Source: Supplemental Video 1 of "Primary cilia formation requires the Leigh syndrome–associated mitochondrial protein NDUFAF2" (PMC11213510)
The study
The authors ask how a mitochondrial complex I assembly factor, NDUFAF2, relates to primary cilia, using cultured human cells, patient-derived cells and zebrafish. In zebrafish they lower ndufaf2 with antisense morpholinos injected at the one-cell stage, and compare larvae given control morpholino, ndufaf2 morpholino, p53 morpholino, or ndufaf2 morpholino plus wild-type NDUFAF2 mRNA.

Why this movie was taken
It is one of four videos cited together with the description of larval body shape, eye and heart. It shows one live zebrafish larva in transmitted light, single panel, with no fluorescent marker; dark and yellowish tones are not reporters. The caption does not give the treatment; by file order it may be the control, but this is unsure. Matching still images are from 5 days post-fertilization; the age here is not stated. The picture appears to be filmed off a screen. No scale bar or clock.

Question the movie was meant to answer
What do the body and the heart region of a living larva from this series look like, and how does the heart move?

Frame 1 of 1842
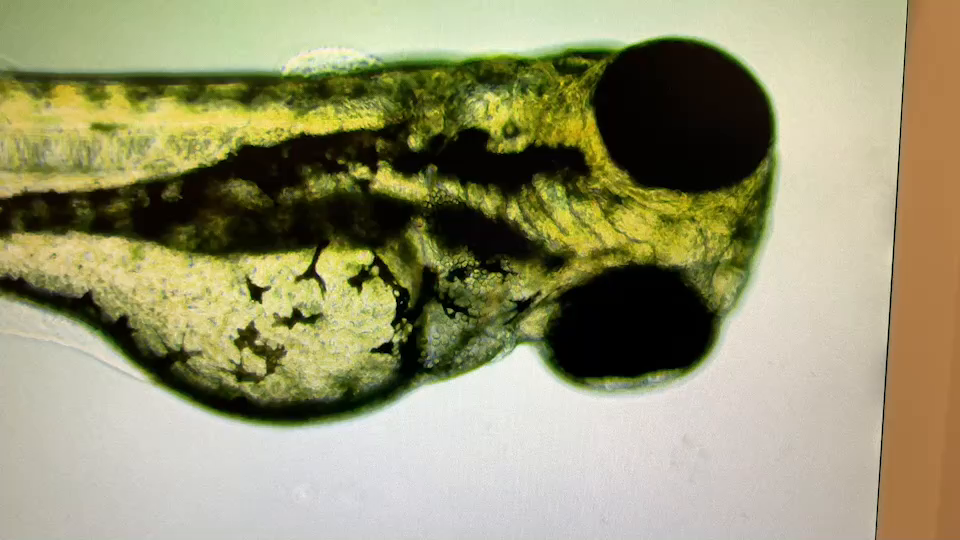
This larva is a young vertebrate running on its yolk while a two-chambered heart pushes blood through the gills and body. In zebrafish, blood enters the atrium from veins crossing the yolk, passes to the ventricle and leaves through the outflow tract; contraction is rhythmic and depends heavily on mitochondrial ATP. That makes the heart a reasonable place to look for effects of losing NDUFAF2, which helps assemble respiratory complex I, while cilia defects in fish often show up as a curved body, abnormal eyes or fluid around the heart. The treatment of this animal is not stated.

Here the trunk is straight over the part in view, and both eyes are large and densely dark because melanin fills the retinal pigment epithelium. Branched melanophores spread over the yolk and the heart region, so pigment cells have migrated and differentiated. The yolk is still bulky, and I see no clearly inflated swim bladder, which hints at an animal younger than, or slow to reach, the usual 5-day state, though the oblique view could mislead. The heart should lie in the compact, translucent pocket between yolk and head. That pocket is not obviously swollen, which argues against severe pericardial oedema. Beating cannot be judged from one frame.

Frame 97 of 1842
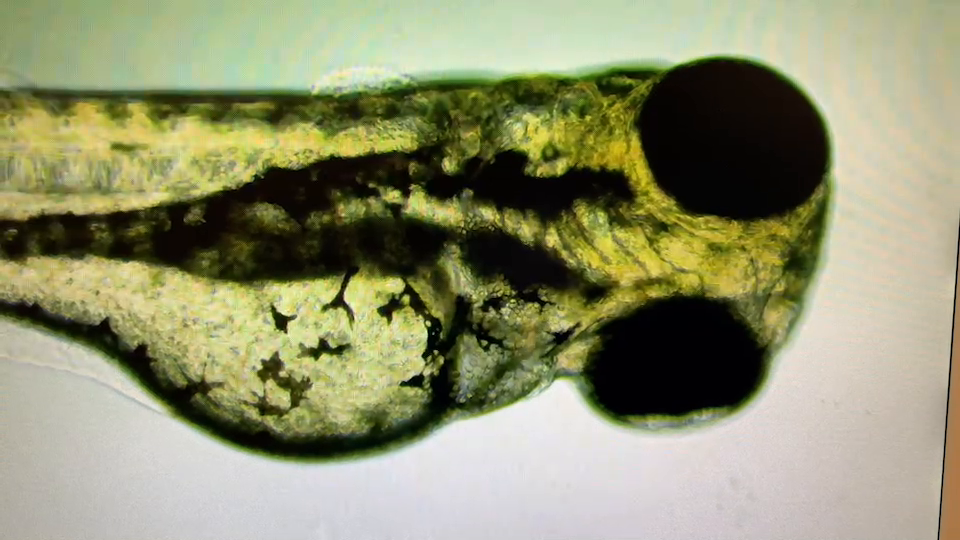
The larva holds its body still while its heart beats steadily. Trunk, yolk, melanophores and both eyes shift together with the edge of the filmed screen, so that displacement comes from the camera and not from swimming, and I see no tail flip or jaw movement. Once this drift is allowed for, tissue in the pocket between yolk and head still moves rhythmically, about once every 12 frames, or roughly eight beats in this interval, while skin and yolk around it show no such rhythm. If the clip runs at 30 frames per second, which is not stated, that would be near 150 beats per minute, plausible for a zebrafish larva.

The heartbeat is myogenic, paced by cells at the venous entrance to the atrium, so it needs no body movement and continues through rest. The outline of the pocket and the melanophores over it hardly move, so the chambers contract inside a pericardial sac that stays compact, again arguing against marked oedema. Stillness would fit an anaesthetised or restrained animal, but larvae also rest between bouts.

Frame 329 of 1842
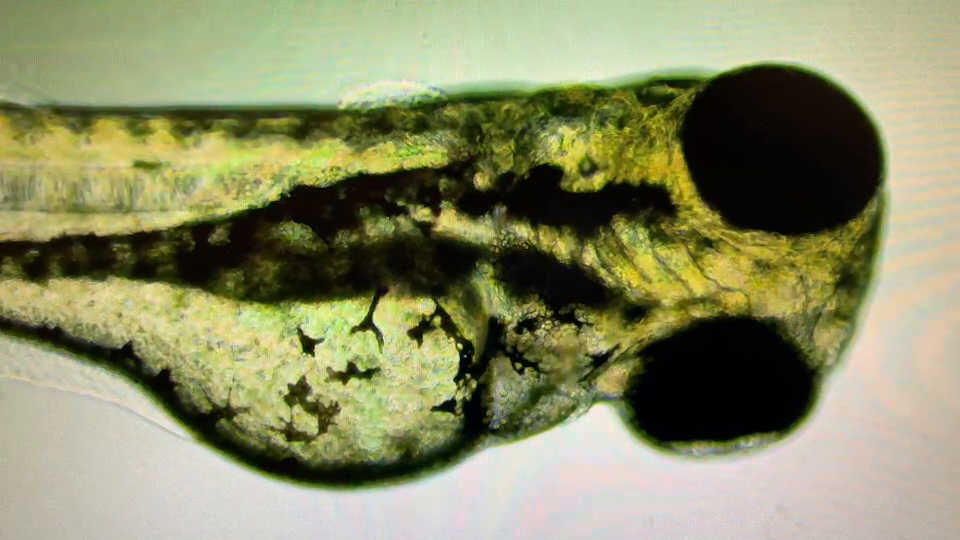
The larva stays at rest, and its heart keeps the same rhythm, with a cycle of about 12.2 frames or some 19 beats since frame 97. The moving tissue forms two patches: a larger one toward the head, probably the ventricle, and one next to the yolk, probably the atrium, where venous blood should enter. Each takes on the tint of blood as it fills, and the two do so in near alternation, as expected if one chamber empties into the other.

The rest of the body does not change. The trunk remains straight, the eyes keep their orientation, and the obliquely banded tissue between and behind them, possibly the pharyngeal arches, shows no opening or closing that would indicate jaw or gill pumping. The whole animal looks slightly larger and displaced, but all parts scale together, so this is reframing and not growth or swelling.

The melanophores on the yolk and over the heart keep their branched outlines, as expected over a short clip, because melanosome transport along microtubules usually takes minutes to change a cell's appearance. The pericardial region keeps its proportions, with no sign of accumulating fluid. The rhythm says little about how much blood each beat moves.

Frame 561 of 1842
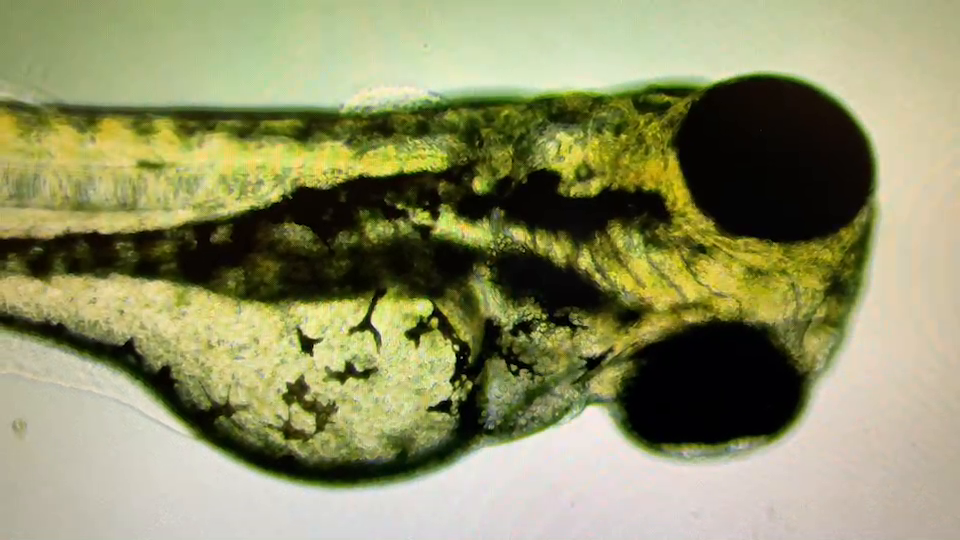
The larva remains at rest, and its heart goes on beating regularly, about once every 12.2 frames, so rate and rhythm have not visibly changed since the start. Trunk, eyes, arch-like bands and melanophores keep their arrangement while the whole view drifts.

The beating tissue lies deep in the pocket, beneath the melanophores, as a patch toward the head and a patch beside the yolk. The tissue along the ventral edge looks smoother now than before, but it does not change in step with the beat, and the outer wall barely shifts, so that smoothing is focus and not a chamber emptying. A heart moving freely beneath a quiet outer wall is what a pericardial cavity of normal size allows.

Behind the upper eye, a rounded clear area with a small dark body is probably the ear with an otolith. In zebrafish, otolith particles first tether to the kinocilia of hair cells (PMC3555896), but one visible otolith does not establish that ciliary function is normal.

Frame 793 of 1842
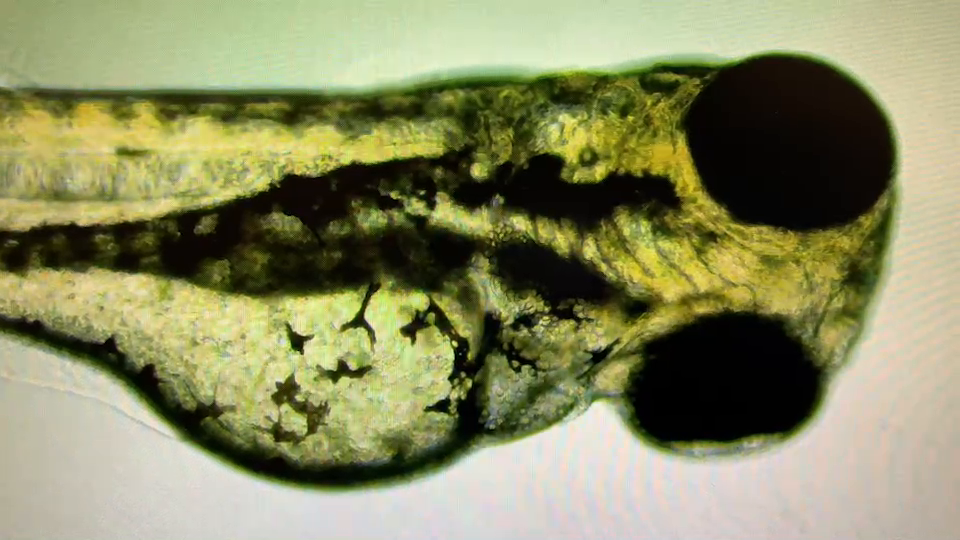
The larva rests along its trunk but folds a pectoral fin, while its heart beats on unchanged. A thin, clear, granular flap has stood off the flank behind the head since the start; it is still there at frame 581 and has gone by 585, although the skin edge beside it stays distinct. So quick a loss fits a fin drawn in against or behind the body by its small adductor muscle better than drifting focus. It does not come back by frame 793, so this is one postural fold and no rhythmic beating, and it suggests that the animal is not deeply anaesthetised.

The heart cycles about every 12.2 frames, some 19 beats in this interval, before and after the fold alike. The ventral edge turns grainy again without following that rhythm, and the sac has not swollen.

The striated band along the trunk is probably the notochord, whose pressurised vacuolated cells stiffen the axis. In other zebrafish work, motile cilia driving cerebrospinal fluid flow help keep that axis straight, so this posture gives no sign of a severe ciliary defect, though the tail is out of view.

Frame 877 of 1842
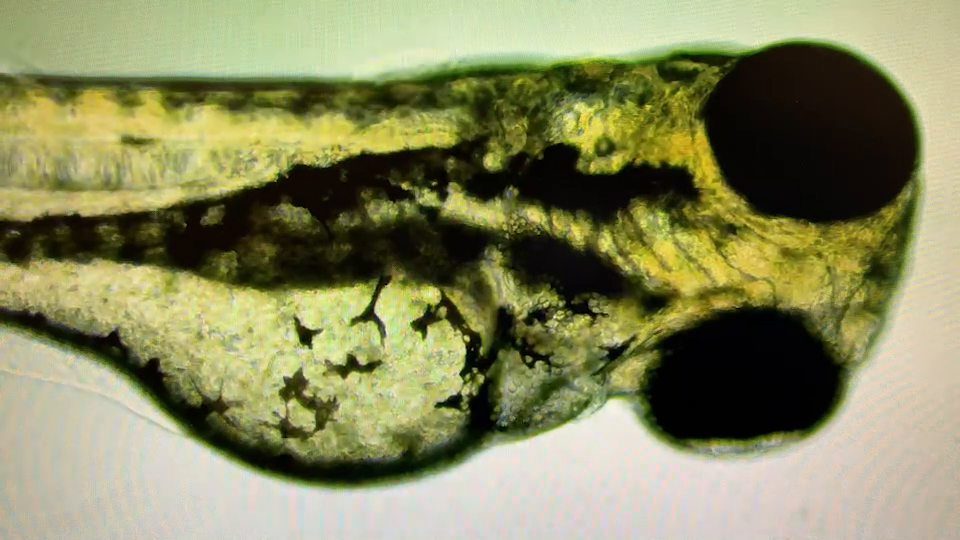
The larva stays at rest with its pectoral fin still folded, and its heart keeps its rhythm, about seven beats of some 12.2 frames each. Both eyes keep their orientation to the head, and the arch-like bands between them neither open nor close, so I see no eye movement or gill and jaw pumping. The head shifts together with the trunk and yolk, which is reframing.

The probable ventricle toward the head and probable atrium beside the yolk continue to fill in near alternation within an unswollen sac. The ventral edge looks smoother again, as it did two notes ago, but it keeps no time with the beat, so I read it as focus. Over the 72 or so beats since the start, the cycle length has varied by only a few per cent between stretches, a regular rhythm. I cannot follow individual blood cells, so flow through the vessels is not shown directly.

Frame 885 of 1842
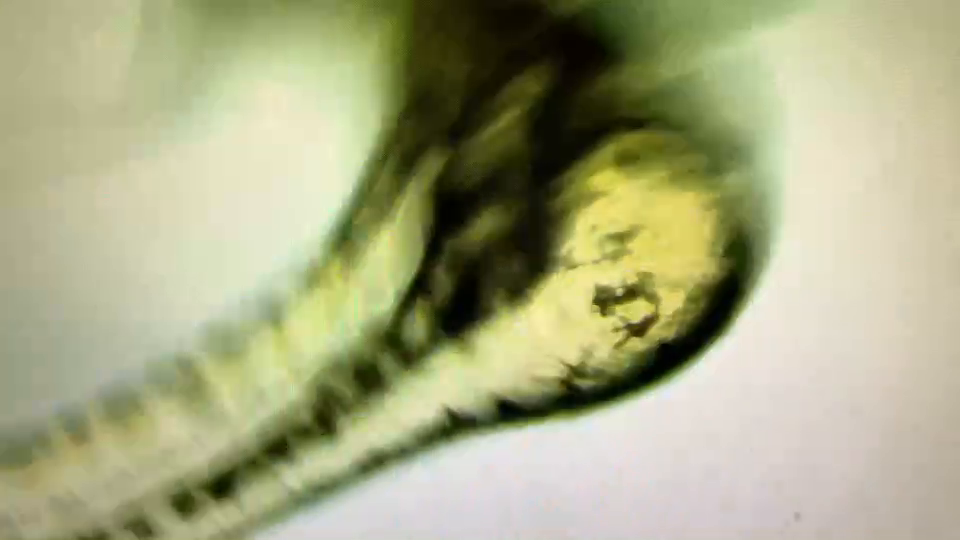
The larva breaks its rest with a sudden whole-body movement, probably a swim or escape bout. The pectoral fin comes out first: folded at frame 877, it stands off the flank again at 881, where the head and back are still in their old place and the yolk is just starting to move. By 885 the animal has swung round with its trunk curved and its head out of focus. A ring-shaped melanophore cluster on the yolk is still recognisable, so this is the same fish, and the bending of its axis goes beyond reframing or a dish shift alone.

In zebrafish, reticulospinal neurons drive motor neurons that contract the trunk muscle on one side; the notochord resists shortening, so the body bends. In other work, the fins stay folded during the fastest startles but are often the first to move in slower ones (PMC3281131), so this looks more like the slower kind or a routine turn. Repeated segments along the trunk, probably myotomes, are now visible. A touch could have triggered it, but I see no probe.

This further weakens my suggestion of anaesthesia, at least deep anaesthesia. The curve is momentary, not a fixed axis defect. The heart region is too blurred to judge.

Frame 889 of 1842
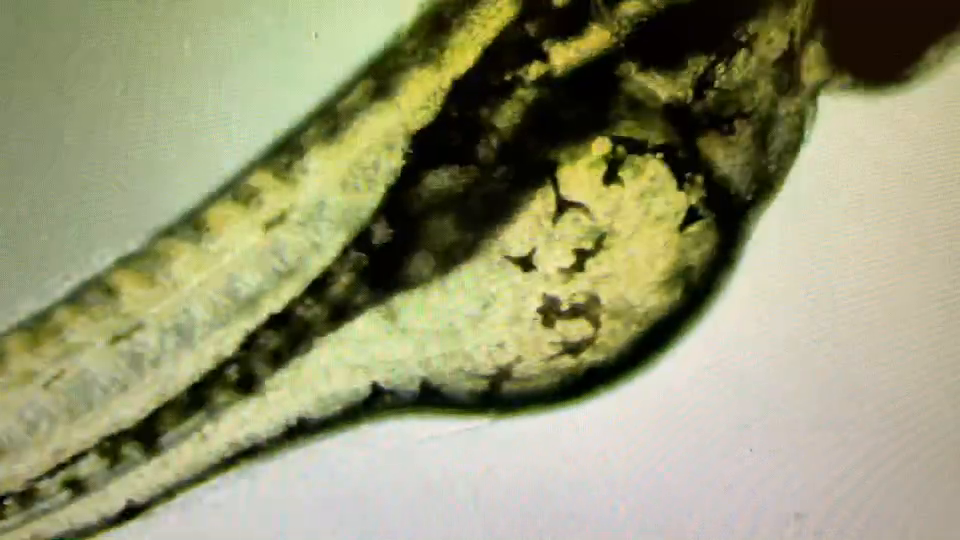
The larva ends its bout and comes to rest turned by about 30 degrees, and the bend in its trunk relaxes within about four frames. Such quick recovery supports a momentary muscle-driven curve over a fixed axis defect; the stiff notochord and opposing trunk muscle probably straighten the body together. The same melanophores lie in the same arrangement on the yolk, so the animal has turned without rolling much and still shows an oblique flank. A nudge by the experimenter could also have turned it, though no tool is in view.

More of the trunk is now exposed, with repeated myotomes along a nearly straight axis and a bulky yolk tapering into a yolk extension beneath the gut region. Dense pigment, probably melanophores above the gut and around the swim bladder area, hides whether that organ has inflated. The remaining yolk still fits a younger or slower larva than expected at 5 days.

The heart region lies between the front of the yolk and the eye. Its ventral wall is notched where it meets the yolk and does not balloon, which strengthens the case against marked pericardial oedema. Four frames are too few to follow a beat.

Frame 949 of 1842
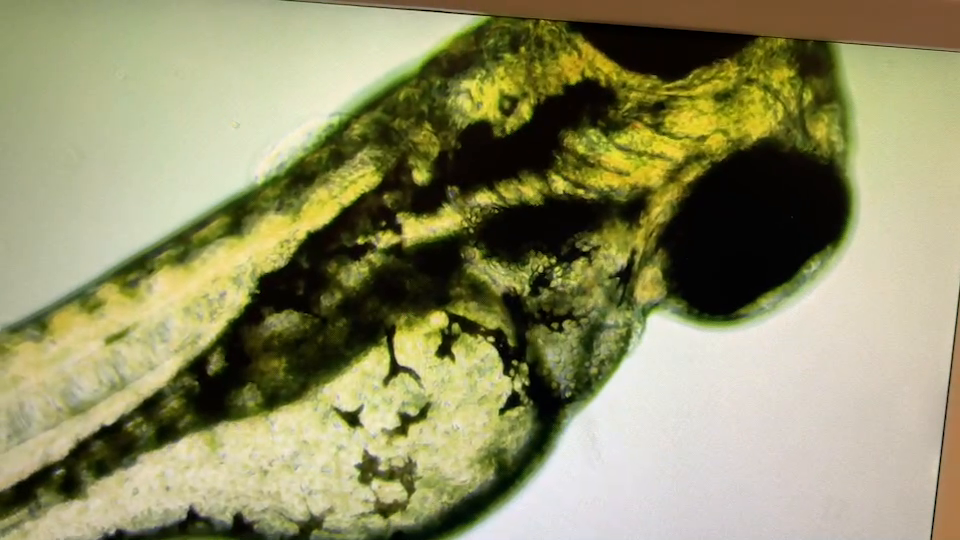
The larva has settled back into rest after its bout: the trunk keeps the same straight line and the head does not turn against it, so the eye and head come into view through reframing. A thin, clear flap beside the trunk behind the head, probably the far pectoral fin put out during the bout, shows no obvious beating, and the arch-like bands do not visibly pump. Larvae commonly pause this way between bouts.

Both eyes are now in view, confirming the oblique position. The near eye is large, smoothly rounded and uniformly pigmented, which speaks against a gross eye defect but says nothing about retinal function.

The heart is beating after the bout at about the pace it had before, close to 12 frames per cycle, although only four or five beats fall in this interval. The exertion has therefore not visibly slowed it or stopped it. The heart region appears as a compact wedge between yolk and eye whose wall curves gently outward and is notched at the yolk, still arguing against marked oedema. An oblique dark band inside sharpens along with focus; it lies outside the tissue that moves with the beat.

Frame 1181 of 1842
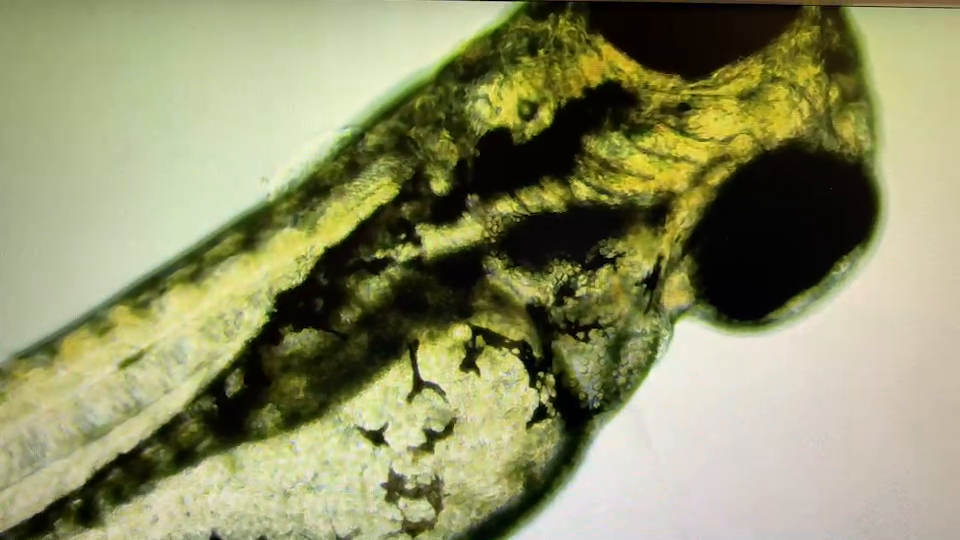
The larva keeps resting, with no second bout after the one that turned it, and its heart beats through the whole interval at about 12.4 frames per cycle, some 19 beats. The trunk holds its line, the eyes keep their angle to the head, and neither the arch-like bands nor the probable pectoral fin makes a clear stroke. The probable otolith stays in place within the ear. This sustained straightness again fits an axis held by notochord and relaxed trunk muscle, with the earlier curve produced by a brief contraction.

The two heart chambers are clearer in this position. Tissue toward the head, probably the ventricle, repeatedly takes on the tint of blood and loses it; a patch beside the yolk, probably the atrium, does so about 0.4 of a cycle earlier. That order is what atrial emptying into the ventricle would give, though I see each beat at only about three moments. The cycle is almost the same length as before the bout. The wedge keeps its gentle outer curve and its notch at the yolk, so fluid is not visibly building up around the beating heart.

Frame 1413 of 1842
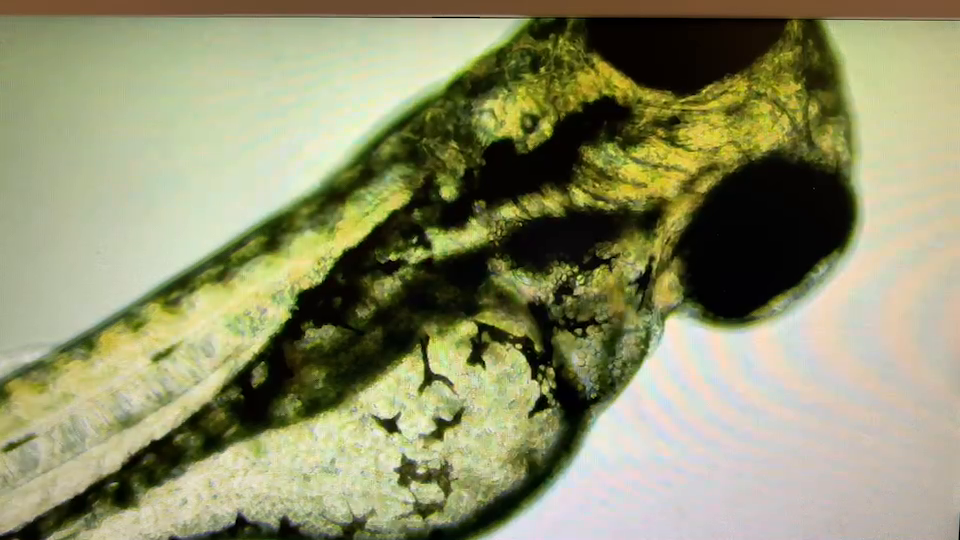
The larva stays at rest along its trunk but folds its far pectoral fin for the second time in the clip. The thin, clear flap behind the head stands off the flank through frame 1329, then goes within about four to eight frames and stays away to the end of the interval. The neighbouring skin edge remains distinct, so a fin drawn in against or behind the body explains this better than blur. In larval zebrafish, small abductor and adductor muscles move the fin independently of the trunk. A single fold, like the one before the first bout, is a postural adjustment and not rhythmic beating, and again argues against deep anaesthesia.

The heart beats on at about 12.4 frames per cycle, some 19 beats, with the probable ventricle filling toward the head in near alternation with the probable atrium by the yolk. The fold does not disturb this rhythm. The trunk remains straight, the eyes hold their angle, the yolk melanophores keep their branches, and the heart region keeps its compact outline without swelling.

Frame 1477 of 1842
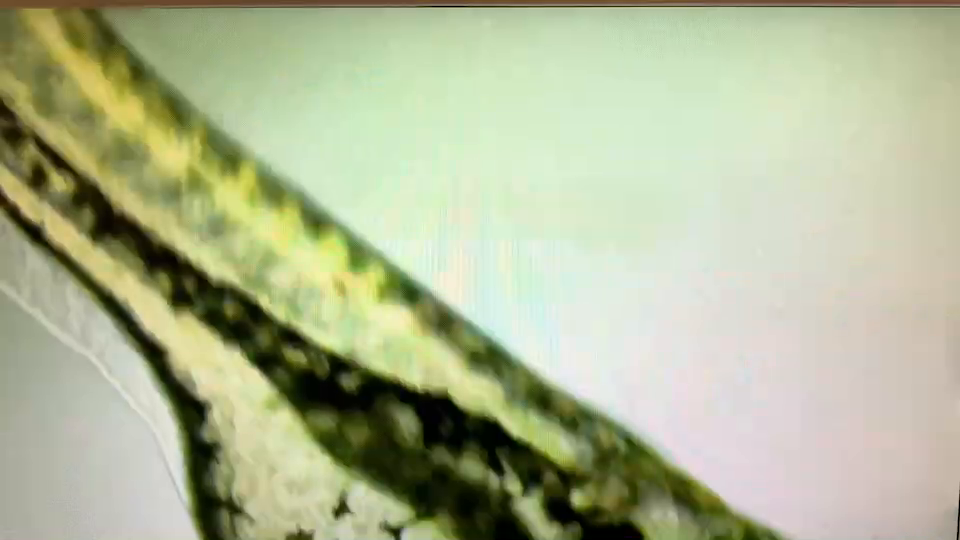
The larva breaks its long rest with a second abrupt movement, probably another swim or escape turn. It holds still through frame 1469, but within the next eight frames its body axis has swung through about 75 degrees, carrying the head and heart region out of view. I see no tool, though a nudge or a moved dish could contribute. Two sudden moves separated by long stillness fit the bout-and-rest behaviour of larval zebrafish, and again argue against deep anaesthesia. Here the trunk is only gently curved, so any strong bend that powered the turn was missed or had already relaxed.

The turn exposes the yolk narrowing into its extension. Beneath it lies a thin, clear membrane, probably the preanal fin fold, an epidermal sheet stiffened in larvae by collagen-like rods, the actinotrichia. It looks continuous over the part in view.

Up to the turn, the heart region stayed compact, and the few beats in this interval are consistent with the same cycle of about 12 frames.

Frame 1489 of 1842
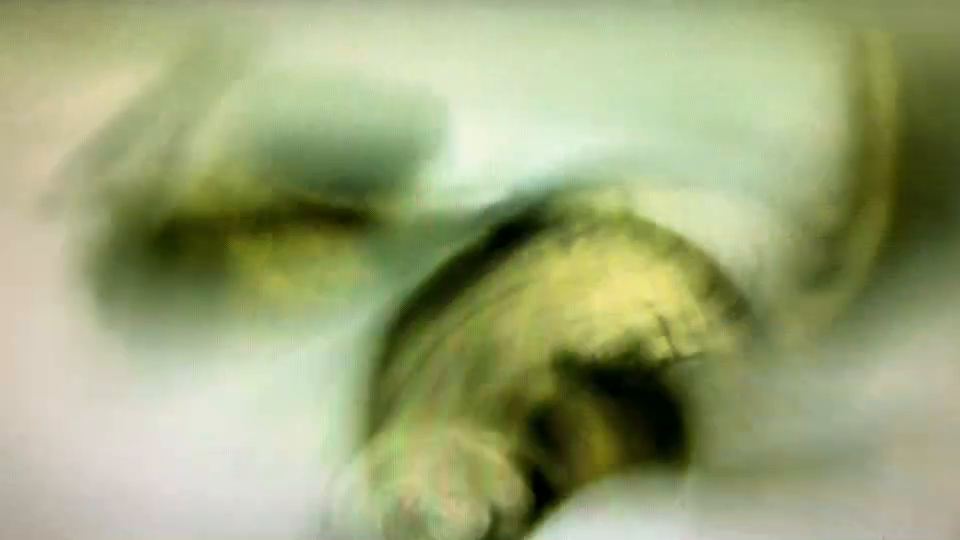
The larva is still in its second bout, and its body now goes into a far tighter bend than the gentle curve I noted at frame 1477. Within two frames the pigmented trunk and yolk have swung and foreshortened; by 1485 the body in focus is rounded into a steep arch, and it keeps nearly the same shape through the current frame. This fits strong contraction of trunk muscle on one side bending the body around the incompressible notochord, probably with a roll, since parts of the animal leave the focal plane. Fine streaks following the arch could be muscle fibres, but motion blur could draw similar lines. The blurred pigmented parts on either side may be head and tail, though I cannot assign them.

Foreshortening exaggerates the curve, and a nudge remains possible. After the long straight rest, this is not evidence of a fixed axis defect. The heart region cannot be identified here.

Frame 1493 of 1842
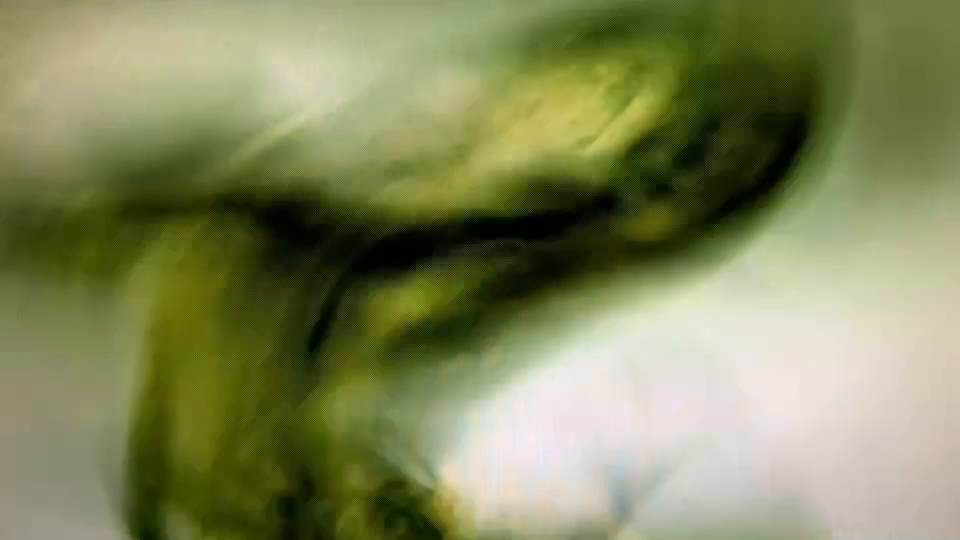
The larva is still moving, and the steep arch I described at frame 1489 is gone within three or four frames. Where its outer side lay there is now clear water, bordered by a long, pigmented stretch of body that curves at one end. At the other end, a second pigmented part runs off at nearly a right angle. Such a rapid change fits trunk muscle relaxing on the bent side, or the opposite side contracting, with the body also rolling. In larval zebrafish, spinal circuits alternate left and right contractions during swimming, but I cannot count strokes here.

The elongated dark bands are probably rows of melanophores along the trunk or gut, now seen from a new angle. The apparent right-angle junction could be a real bend, foreshortening, or two successive positions blended by the screen recording, so I would not measure curvature from it. The brief arch still looks postural, not a fixed axis defect. I cannot identify the heart or judge its beat.

